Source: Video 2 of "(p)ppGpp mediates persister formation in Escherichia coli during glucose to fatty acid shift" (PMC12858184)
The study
The authors grow Escherichia coli (K-12 strain NCM3722) on glucose, move the cells abruptly to a different carbon source together with an antibiotic, and ask how the change of nutrient affects the cells' response to the antibiotic. The carbon sources compared are pyruvate, succinate, malate, fumarate and oleic acid.

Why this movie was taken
It is one of a set of time-lapse movies, one per carbon source, used to follow cell morphology after the shift. Here, cells growing exponentially in M9 glucose medium were washed and placed on a 1% agarose pad of M9 medium with succinate and ampicillin, at 37 °C. The strain is presumably wild type. Single panel, phase contrast, 100x oil objective; cells appear dark on a grey background, with no fluorescent marker. One image every 5 min for about 6 h (72 frames). No clock or scale bar is printed. The carbon source is identified from the file number and the supplementary list, not from a label in the frames.

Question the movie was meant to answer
What happens to the appearance of individual cells over time after this shift in the presence of ampicillin, and when does any change occur?

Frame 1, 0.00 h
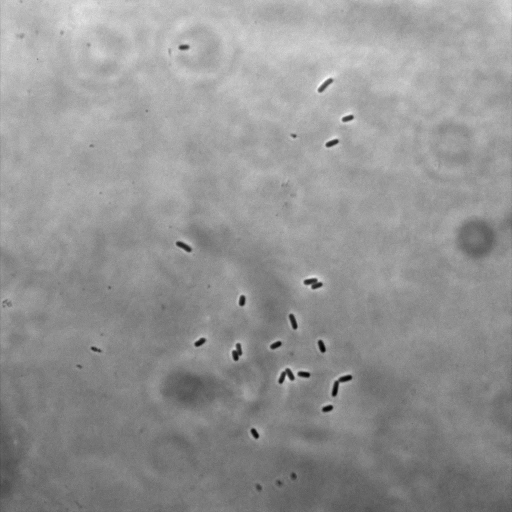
These E. coli cells are turgid rods whose shape and survival depend on a peptidoglycan wall, which growing cells must continually cut open and extend. Penicillin-binding proteins crosslink the new strands. Ampicillin acylates these enzymes, and in growing cells the wall is then thought to fail through continued hydrolase activity and futile cycles of synthesis and breakdown, so killing generally tracks growth rate. The shift to succinate attacks the other side of that relationship. Cells growing on glucose run glycolysis and keep succinate uptake (DctA) and gluconeogenic enzymes such as PEP carboxykinase low; they must now reverse carbon flow to make sugar phosphates, including wall precursors, and other work shows that such switches often cause a growth lag. The movie therefore asks whether, and when, cells resume enough growth for the drug to lyse them.

At this moment the roughly twenty cells look intact. They are short, smooth, uniformly phase-dark rods, meaning the cytoplasm is still dense and retained, with no bulges, filaments or pale ghosts. Several lie in touching pairs, probably sisters from divisions during glucose growth, and the varied lengths fit an unsynchronised population. A single frame cannot show whether they are growing or already arrested.

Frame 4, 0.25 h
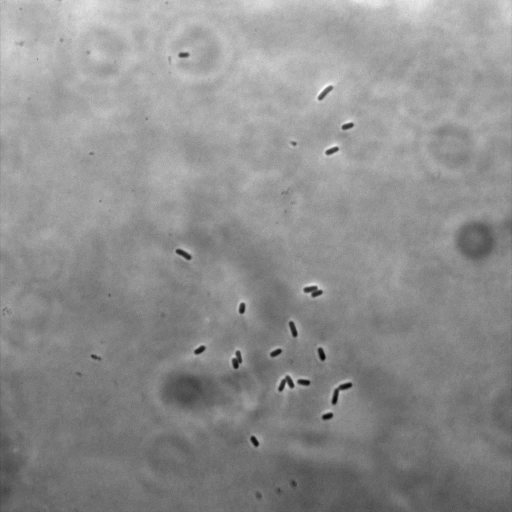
The cells have stopped elongating, or nearly so, which fits a growth arrest after the loss of glucose. This strain doubles in roughly 40 to 45 minutes on glucose minimal medium, so 15 minutes of continued growth would lengthen each rod by about a quarter. Instead, both long and short rods gain only about 2%, close to the limit of what can be measured, and no pair separates further or divides. All the cells shift together, which is drift of the field rather than motility.

No cell bulges, pales or lyses, so every envelope still holds its contents. Ampicillin has probably already reached the periplasm and begun acylating its targets, but with little wall being inserted or cut, the damage would build slowly. The likely cause of the arrest is the shortage of gluconeogenic flux described earlier. Early growth inhibition by the drug itself cannot be excluded without a drug-free succinate control, and intact shape does not prove viability.

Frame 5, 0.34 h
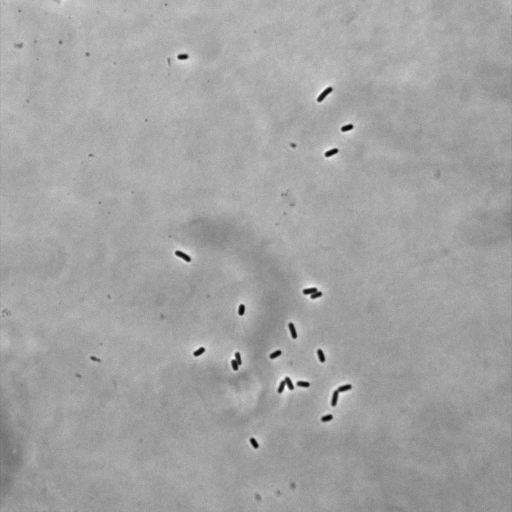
The cells remain close to arrest, with no visible growth, division or lysis over these five minutes. At the glucose rate a rod would lengthen by only about 8%, which is near the limit of measurement, so this interval alone says little. Added to the previous fifteen minutes, though, continued growth should have made each rod nearly 40% longer, and the actual gain of about 3% strengthens the case for near-arrest. Touching sisters also keep their angles and contacts, with no sign of pushing each other apart as elongating neighbours would.

All 21 rods keep smooth outlines without bulges, so their envelopes are still unbroken. They look darker mainly because the background has cleared and the contrast has improved; this should not be read as the cytoplasm shrinking or becoming denser. Probably the cells are still short of gluconeogenic flux and insert little new wall, leaving ampicillin few active sites to turn into lethal damage.

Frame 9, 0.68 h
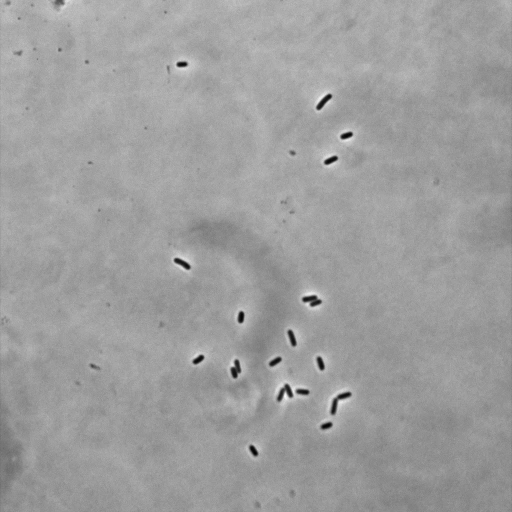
The cells are no longer completely arrested: slow elongation has begun, though far below the glucose pace. Since the start, rods that can be measured singly have lengthened by about 7% (4 to 16%), more than half of it after 0.34 h, whereas 41 minutes at the glucose rate would have nearly doubled them. None of the 21 cells has divided, and touching sisters keep their arrangement. The downshift is therefore a severe slowdown rather than a full stop, probably because a little gluconeogenic flux already supplies wall precursors.

The absence of damage tells us more now. In growing E. coli, lethal beta-lactam doses bring bulging and lysis after about an hour (PMC8372035), while blocking mainly the division enzyme PBP3 yields filaments. Neither appears here, which makes the nutrient shift, rather than the drug, the likelier cause of the slowdown. Wall synthesis and hydrolysis are probably both running low while cells retool for gluconeogenesis. The dose is not given, so weak drug action cannot be excluded. Dark, smooth rods show retained cytoplasm and an unbroken envelope, but do not measure turgor.

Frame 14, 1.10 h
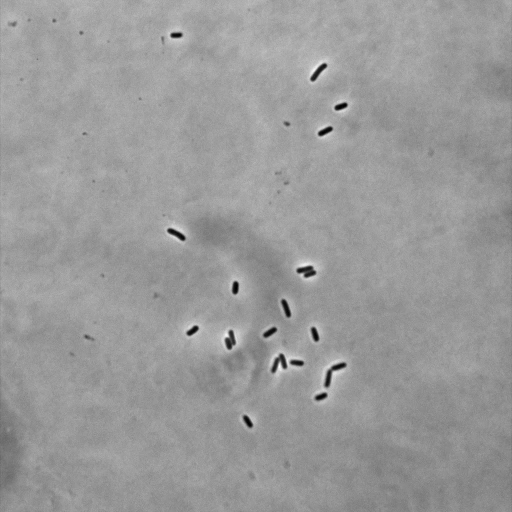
The cells are now clearly growing again, but slowly. Over these 25 minutes all thirteen rods that can be measured singly lengthen, by about 11% (6 to 16%), a pace that would double a cell in roughly three hours. That falls well short of adapted growth: a doubling time of about 80-90 minutes, plausible for this strain on succinate, would add more than 20%. None of the 21 cells divides, and touching sisters keep their arrangement.

The restart is shared rather than confined to a few cells. In another study of E. coli moved from glucose to succinate, only about 2% of cells resumed growth and the rest stayed dormant (PMC4299493); no such non-growing class is seen here, perhaps because strain and conditions differ. Gluconeogenic flux is probably beginning to supply wall precursors in every cell, and each new insertion site becomes a place where ampicillin can do damage. No rod bulges, lyses or becomes a pale ghost; the slightly greyer touching cells are better explained by focus than by leakage. Envelope failure, if it comes, should lag behind renewed growth.

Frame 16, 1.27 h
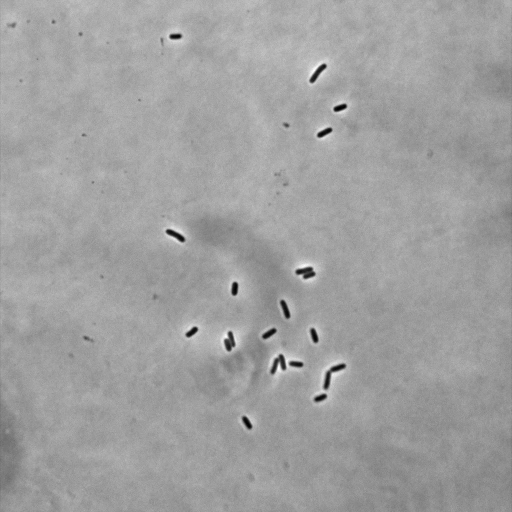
The cells keep elongating slowly and steadily, which supports the restart seen by 1.10 h. Most measured rods gain another 3-5% in these ten minutes, the same pace as before, and they are now about 23% longer than at the start (14 to 38%). Fully succinate-adapted cells would have lengthened by about 8% in this interval, so growth is still limited. No cell divides, and touching sisters keep their angles and contacts.

All 21 cells also remain phase-dark, without bulges or ghosts, so after 76 minutes with ampicillin no envelope has visibly failed even though wall is being extended. Insertion and cutting are probably still too slow to have turned drug-blocked crosslinking into a breach, because gluconeogenic supply limits them. Intact outlines cannot show how many penicillin-binding proteins are already acylated, so hidden damage, or a drug dose too low to lyse cells this soon, remains possible.

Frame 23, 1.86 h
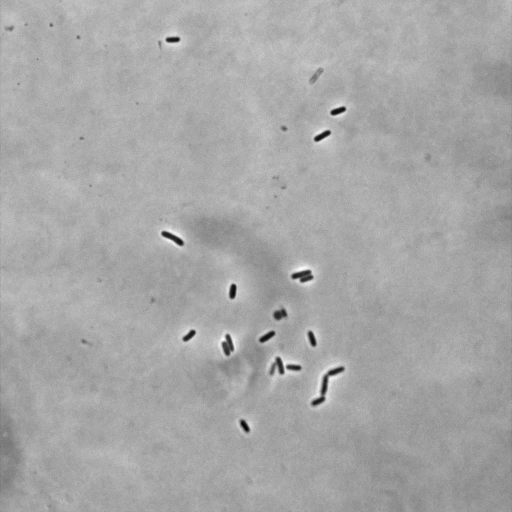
The cells keep growing slowly, and the first envelopes are failing. Many isolated rods are now roughly 10-20% longer than at 1.27 h, and none has visibly divided. Gluconeogenesis is probably supplying enough precursor for wall insertion and cutting, turning blocked crosslinking into damage.

Four cells fail in different ways. One of the two longest rods shortens by about a tenth by 1.77 h while still dark, then within about five minutes becomes a pale ghost another quarter shorter. A first release of wall tension followed by loss of cytoplasm and turgor would explain this. The lowest isolated cell also stops growing and shortens by about 13% between 1.69 and 1.86 h, but stays dark. Between 1.77 and 1.86 h another rod becomes a rounded body beside a short remnant, probably protoplasm bulging through a wall breach. A cell of the touching trio fades progressively from about 1.7 h, suggesting slower leakage, since its neighbour stays dark.

The other 17 cells remain dark and keep their rod shape. This timing fits growth-dependent killing, but cumulative drug exposure could also set the delay.

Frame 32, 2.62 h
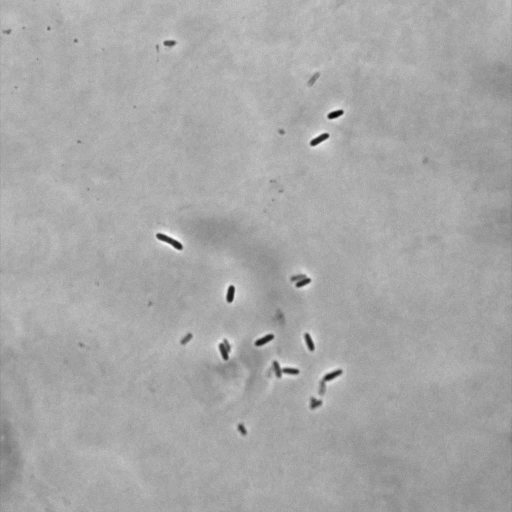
The population has moved from the first failures into continuing, staggered lysis, while the survivors keep growing slowly. Eight more cells lose contents. The chain's middle cell pales by 2.11 h and the longer cell of the upper touching pair by 2.28 h. The uppermost cell shows a small side bulge at 2.37 h and pales by 2.45 h. The chain's lowest cell and an isolated rod fail by 2.62 h, when the trio's tilted cell also loses about a fifth of its density. One cell of the lower pair shortens by 2.11 h and then fades. The lowest isolated cell, already shrinking at 1.86 h, is now about 30% shorter than its peak and greying.

Shortening recurs in these failures. The chain's lowest cell contracts by about 15% while still dark before it becomes a lobed body, and the isolated rod loses about a fifth of its length as it pales. Probably a wall defect first releases tension, and the stretched wall recoils before or as the membrane fails.

About ten cells remain dark, many 10-20% longer than at 1.86 h without visible division. Resumed wall insertion under blocked crosslinking probably drives the killing, but the long bent rod elongates and persists, so elongation alone does not predict who dies next. Touching cells also fail separately, suggesting that each cell's damage or restart timing matters, rather than a synchronous drug threshold.

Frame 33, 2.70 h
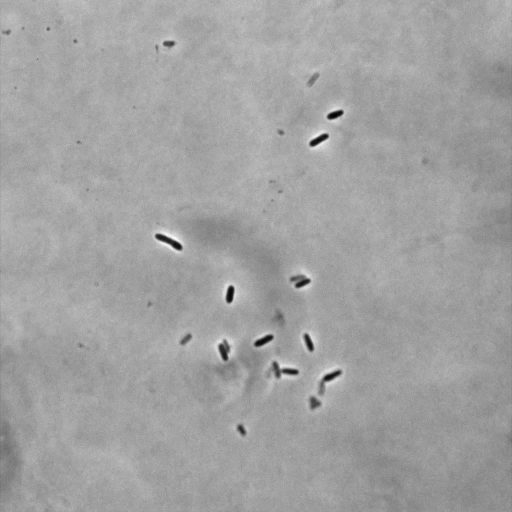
No further cell clearly lyses in these five minutes; the main change is that the chain's lowest cell, already ruptured by 2.62 h, continues to come apart. Its dark lobes blur into a broader, paler, roughly triangular body, as expected if residual cytoplasm is leaking or spreading within membrane no longer held by an intact wall. Its middle neighbour keeps a pale rod outline, so wall remnants can outlast the contents.

The tilted cell in the touching trio, which lost about a fifth of its density by 2.62 h, stays grey beside its dark partner with little further loss, so after an initial drop its membrane leaks slowly at most. About ten other cells stay dark, without division. Even succinate-adapted growth would add only about 4% in this time, so the interval cannot show whether they are still elongating. Failure therefore remains sporadic, probably because restart timing and accumulated wall damage differ between cells.

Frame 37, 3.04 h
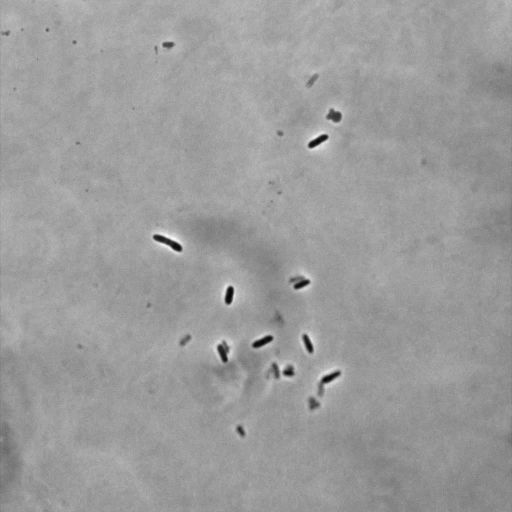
Two more cells rupture in the same five minutes, and deformation comes before loss of contents. The upper isolated rod is still a dark rod at 2.87 h but has shortened by about a tenth since 2.45 h. By 2.96 h it is a compact body with several lobes, still dark, and it is distinctly paler by 3.04 h. Probably the wall breaks locally, turgor pushes membrane-bound protoplasm through the gaps, and leakage follows as that membrane stretches or fails. The horizontal cell of the trio, a dark rod until 2.87 h, bulges sideways near its middle and shortens, but keeps more of its dark material. Its tilted neighbour keeps paling without bulging, so gradual fading and lobed rupture look like two courses of failure.

Eight cells remain dark and undivided. Several, including the long bent rod, appear about 5-10% longer. Four of these long-lived rods have also grown about 25-35% wider than in the first half hour, whereas the rod above the chain has not. In other work, loss of the elongation synthase PBP2 makes rods wide, so ampicillin may be disturbing wall insertion along the sidewall; this is a guess from shape. Death still tracks resumed growth only loosely, probably because wall damage differs between cells.

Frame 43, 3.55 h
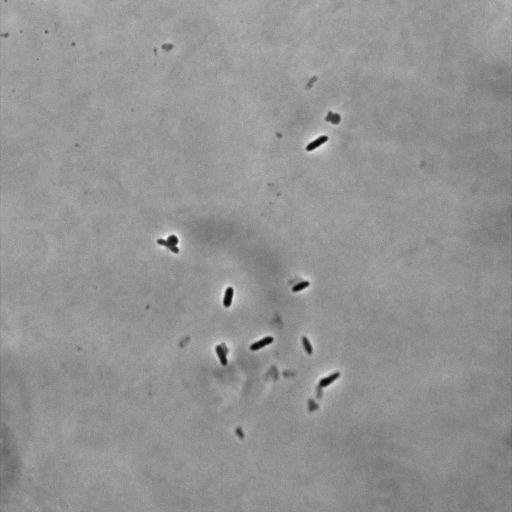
The longest survivor now fails by bulging, while most other dark cells keep growing slowly. The long bent rod had doubled its starting length by 3.21 h without dividing. It then shortens by about 8% while still dark, with one half wider than the other, and by 3.46 h a round, dark protrusion emerges near mid-cell and its two arms fold around it. Probably a first wall defect released some tension, then turgor drove membrane-bound protoplasm through a larger local breach and the arms recoiled. In other work, beta-lactam bulges often arise at mid-cell, where septal synthesis concentrates, but no septum can be resolved here. The bulge stays dark at 3.55 h, so its membrane still holds much of the contents.

The trio's bulged cell shows the later step: it keeps dark material until 3.21 h, shrinks to a small remnant by 3.30 h, then fades. Bulging can therefore precede full loss by 15 minutes or more.

Of the seven remaining rods, several appear about 10% longer and wider, and none divides. One, above the chain, shortens by about a tenth and turns paler at 3.55 h, so its wall has probably recoiled as turgor fell. The bent rod's earlier persistence was delay rather than escape, which fits growth-dependent damage without proving it.

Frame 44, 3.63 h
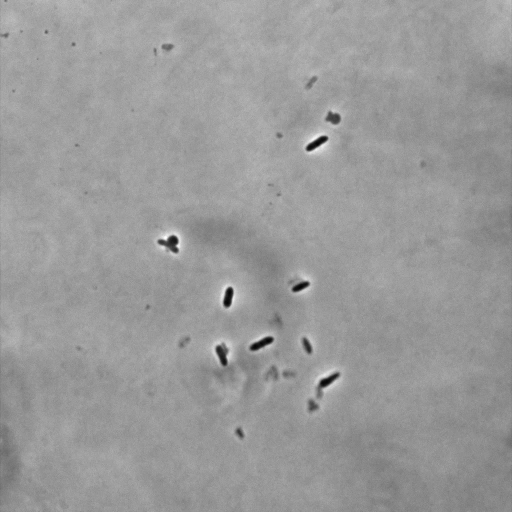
No new cell ruptures in these five minutes, but the rod above the chain continues to lose density and length, which makes the failure suspected at 3.55 h more likely. It is now nearly a fifth shorter than at 3.46 h and greyer, while nearby isolated rods stay dark and hold their length, so a general focus change is a poor explanation. It keeps a smooth rod outline. Probably turgor dropped when a small defect opened, the stretched wall recoiled, and cytoplasm is now escaping through a gap too small for protoplasm to push through.

The folded rod's bulge keeps its size and most of its density, so the fast phase was the wall breach. Since then its membrane has held, for about ten minutes.

The chain's top cell is wider at the end touching its dead neighbour, as it already was at 3.55 h. This could be early local wall weakening, but tilt could also produce it. The other dark rods do not divide and lengthen by no more than about 3%, consistent with slow growth over so short an interval.

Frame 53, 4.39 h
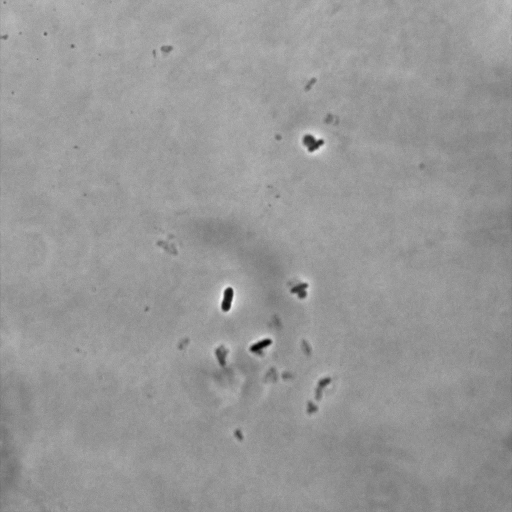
Growth-linked envelope failure now reaches nearly all the survivors. The folded rod's bulge empties by 3.72 h, so its exposed membrane held for only about 15 minutes. In contrast, the upper isolated rod, ruptured at 2.96 h, keeps a fairly dark body until 4.31 h and loses most of it within the next five minutes, some 80 minutes later. Wall breach and membrane failure are therefore separable steps with very variable delays.

The chain's top cell shortens and pales by 4.06 h, supporting early wall weakening at its wider end. The dark rod below the earlier bulged body, by now twice its starting length and about 40% wider, suddenly gains a large side lobe by 4.23 h, and the upper touching pair's last dark cell becomes lobed by 4.39 h. The rod above the chain fades to a ghost without bulging; the lower pair's remaining cell also greys.

Only two rods stay fully dark. One stops growing by 3.89 h, contracts by about 20%, and shows a small side protrusion from about 4.1 h, probably a breach that has released wall tension without opening the membrane. The other is about 20% longer than at 3.63 h and some 50% wider than early on, with a slight mid-cell waist, from either attempted division or uneven widening; although about 2.4 times its starting length, it has not divided.

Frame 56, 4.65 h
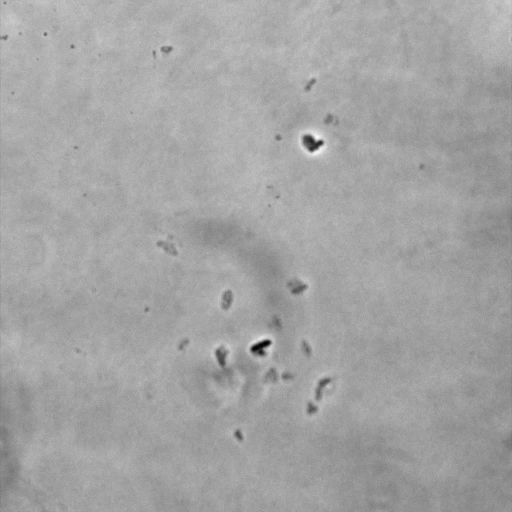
The last rod with a smooth, unbroken outline now fails, so ampicillin-treated growth has ended in a visible envelope defect in essentially every cell here. The waisted rod shortens by about 15% by 4.48 h and gains a small protrusion on one side near mid-cell. The protrusion widens and the rod shortens further by 4.56 h while the body stays dark, then the whole cell is a pale, rod-shaped ghost by 4.65 h. Probably a small wall breach released tension first, and the membrane held for 5-10 minutes before giving way abruptly. A breach near the waist fits weakness at a division site, but no septum was visible.

The upper touching pair's lobed cell loses its lobe and much of its density by 4.48 h. In the other dark rod, the side protrusion enlarges and darkens, most clearly by 4.65 h, supporting the breach suspected earlier. It and the rounded, lobed cell keep dense contents; the latter's membrane has held about 25 minutes since its wall failed.

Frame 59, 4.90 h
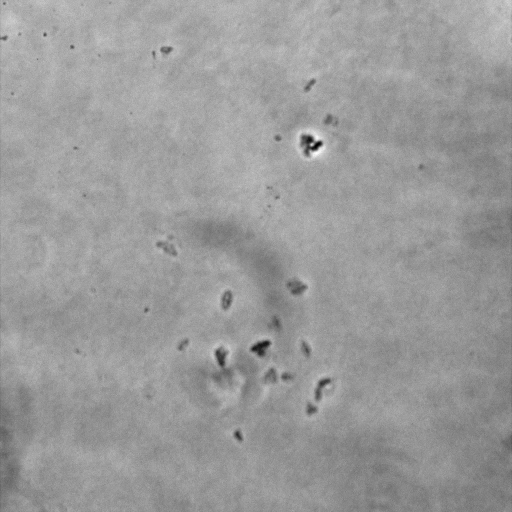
The last cell with a rod-shaped, dense body now loses much of its contents, so its earlier wall breach ends in membrane failure. Its side protrusion grows rounder through 4.73 and 4.82 h while the main body stays very dark. Within the next five minutes the body pales and blurs with the protrusion into a wedge. Neighbouring ghosts look slightly darker and sharper at that moment, so defocus does not explain the loss. The membrane therefore held for about 45 minutes after the first visible protrusion, and probably gave way as the unsupported protoplasm kept expanding.

The rounded, lobed cell takes on several dark clumps with lighter gaps by 4.82 h, more distinctly by 4.90 h. Its protoplasm is probably folding into lobes, although splitting into membrane-bound pieces or uneven leakage cannot be excluded. The remaining density and strong halo suggest that it is still sealed, about 40 minutes after wall failure, but retained contents do not establish viability. The other ghosts persist without regrowth.

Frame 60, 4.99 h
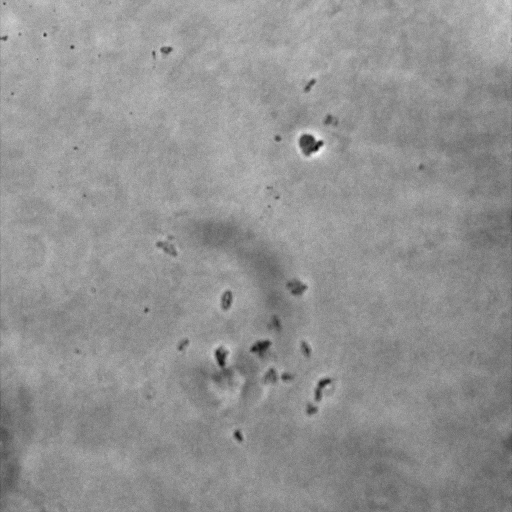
The rounded, lobed cell reorganises into a single, smoother body, so its membrane is probably still sealed about 45 minutes after its wall visibly failed. The gaps between its dark clumps fill within five minutes, leaving a broad, fairly even body, about a fifth larger in outline, with a small, very dark knob on one side. Probably connected protoplasm is swelling with water and rounding up as less wall restrains it. The knob is what remains of the original rod and may still be held in by wall. The slightly lighter, more even interior fits dilution, although phase contrast does not report density linearly in thick bodies. The quick merging shows that the clumps were folds or lobes of one cell.

The wedge-shaped cell, in contrast, keeps fading, especially in its protrusion, which supports membrane failure there. Neighbouring ghosts keep their shapes, so focus alone does not explain either change, and none regrows. The swollen cell's retained contents show slow lysis, not recovery of growth.

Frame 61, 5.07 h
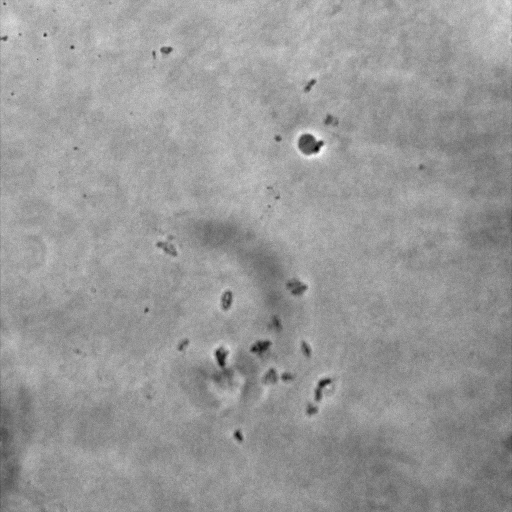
The last dense cell rounds further into a spheroplast-like body, which supports a membrane still sealed about 50 minutes after its wall visibly failed. The pointed lower edge seen at 4.99 h retracts and the large lobe becomes almost circular, with an even, dark interior and a strong halo. A freely leaking protoplast should collapse or pale instead. Its outline also grows by about 10% in area, so water entry probably continues while membrane tension, rather than wall, sets the shape of that lobe.

The small dark knob keeps its place and shape, so it may still be held by wall. In other work the outer membrane can also carry load, which could help explain this survival without osmotic protection. The wedge-shaped cell becomes slightly patchier, as expected for residual contents after lysis. Other remnants hold their shapes and none regrows.

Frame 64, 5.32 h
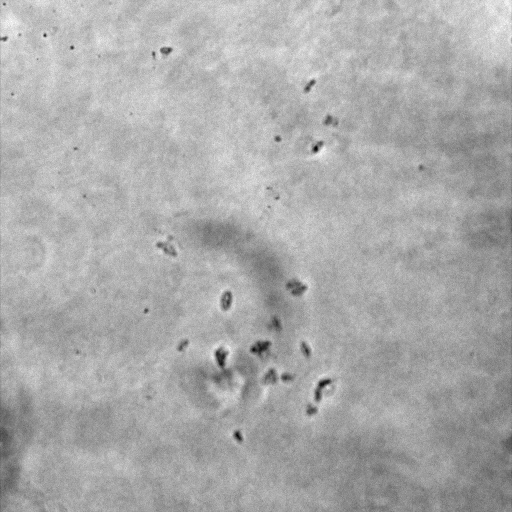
The last sealed cell finally lyses, about an hour after its wall visibly failed, so no cell in the field now keeps a clearly dense, intact body. Its lobe becomes notched and tapered at 5.15 h, then by 5.24 h is round again, about 15% larger in outline and paler. Within the next five minutes it vanishes, leaving only a faint trace. Probably the unsupported membrane first had slack, then water entry rounded and stretched it until it burst. The lighter interior fits dilution, and such complete, abrupt loss fits rupture better than slow leakage.

The small dark knob stays in place, supporting the idea that it is a stiff, wall-bound remnant of the original rod. Its density may be trapped material or a small sealed compartment, and does not establish viability. The other remnants hold their shapes, with no regrowth.

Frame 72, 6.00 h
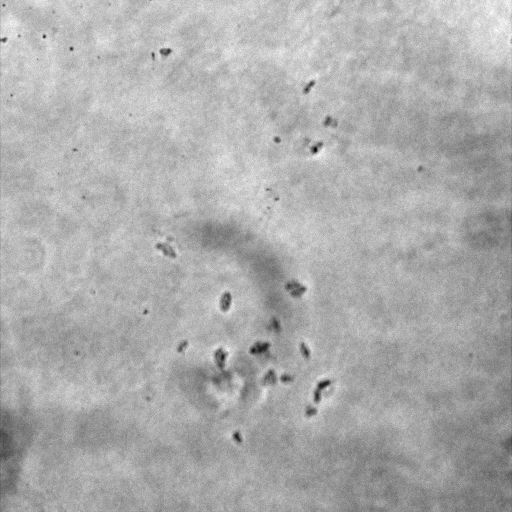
The population has reached its endpoint: lysis is complete, and over these 41 minutes no remnant elongates, divides or regains a dense rod shape. A cell growing at the slow pace seen before lysis would have lengthened by more than 10%, and a fully succinate-adapted one by roughly 35-40%, so visible regrowth is absent. The one modest change is in the tapered, lobed remnant, which gradually loses density and shows a paler interior inside a darker edge. Residual cytoplasm is probably still seeping out or breaking down inside an envelope shell. Other ghosts keep their outlines, suggesting that wall and outer-membrane remnants outlast the contents, and the small dark knob also persists without growing.

Across the movie, near-arrest lasted only about 20-30 minutes, slow elongation followed for an hour or more, and visible failures ran from about 1.8 to 5.3 h. That order fits delayed, growth-dependent killing, with the nutrient shift postponing death rather than preventing it. Without a drug-free succinate control the cause of the slowdown remains inferred, and about twenty cells are too few to exclude rare persisters.

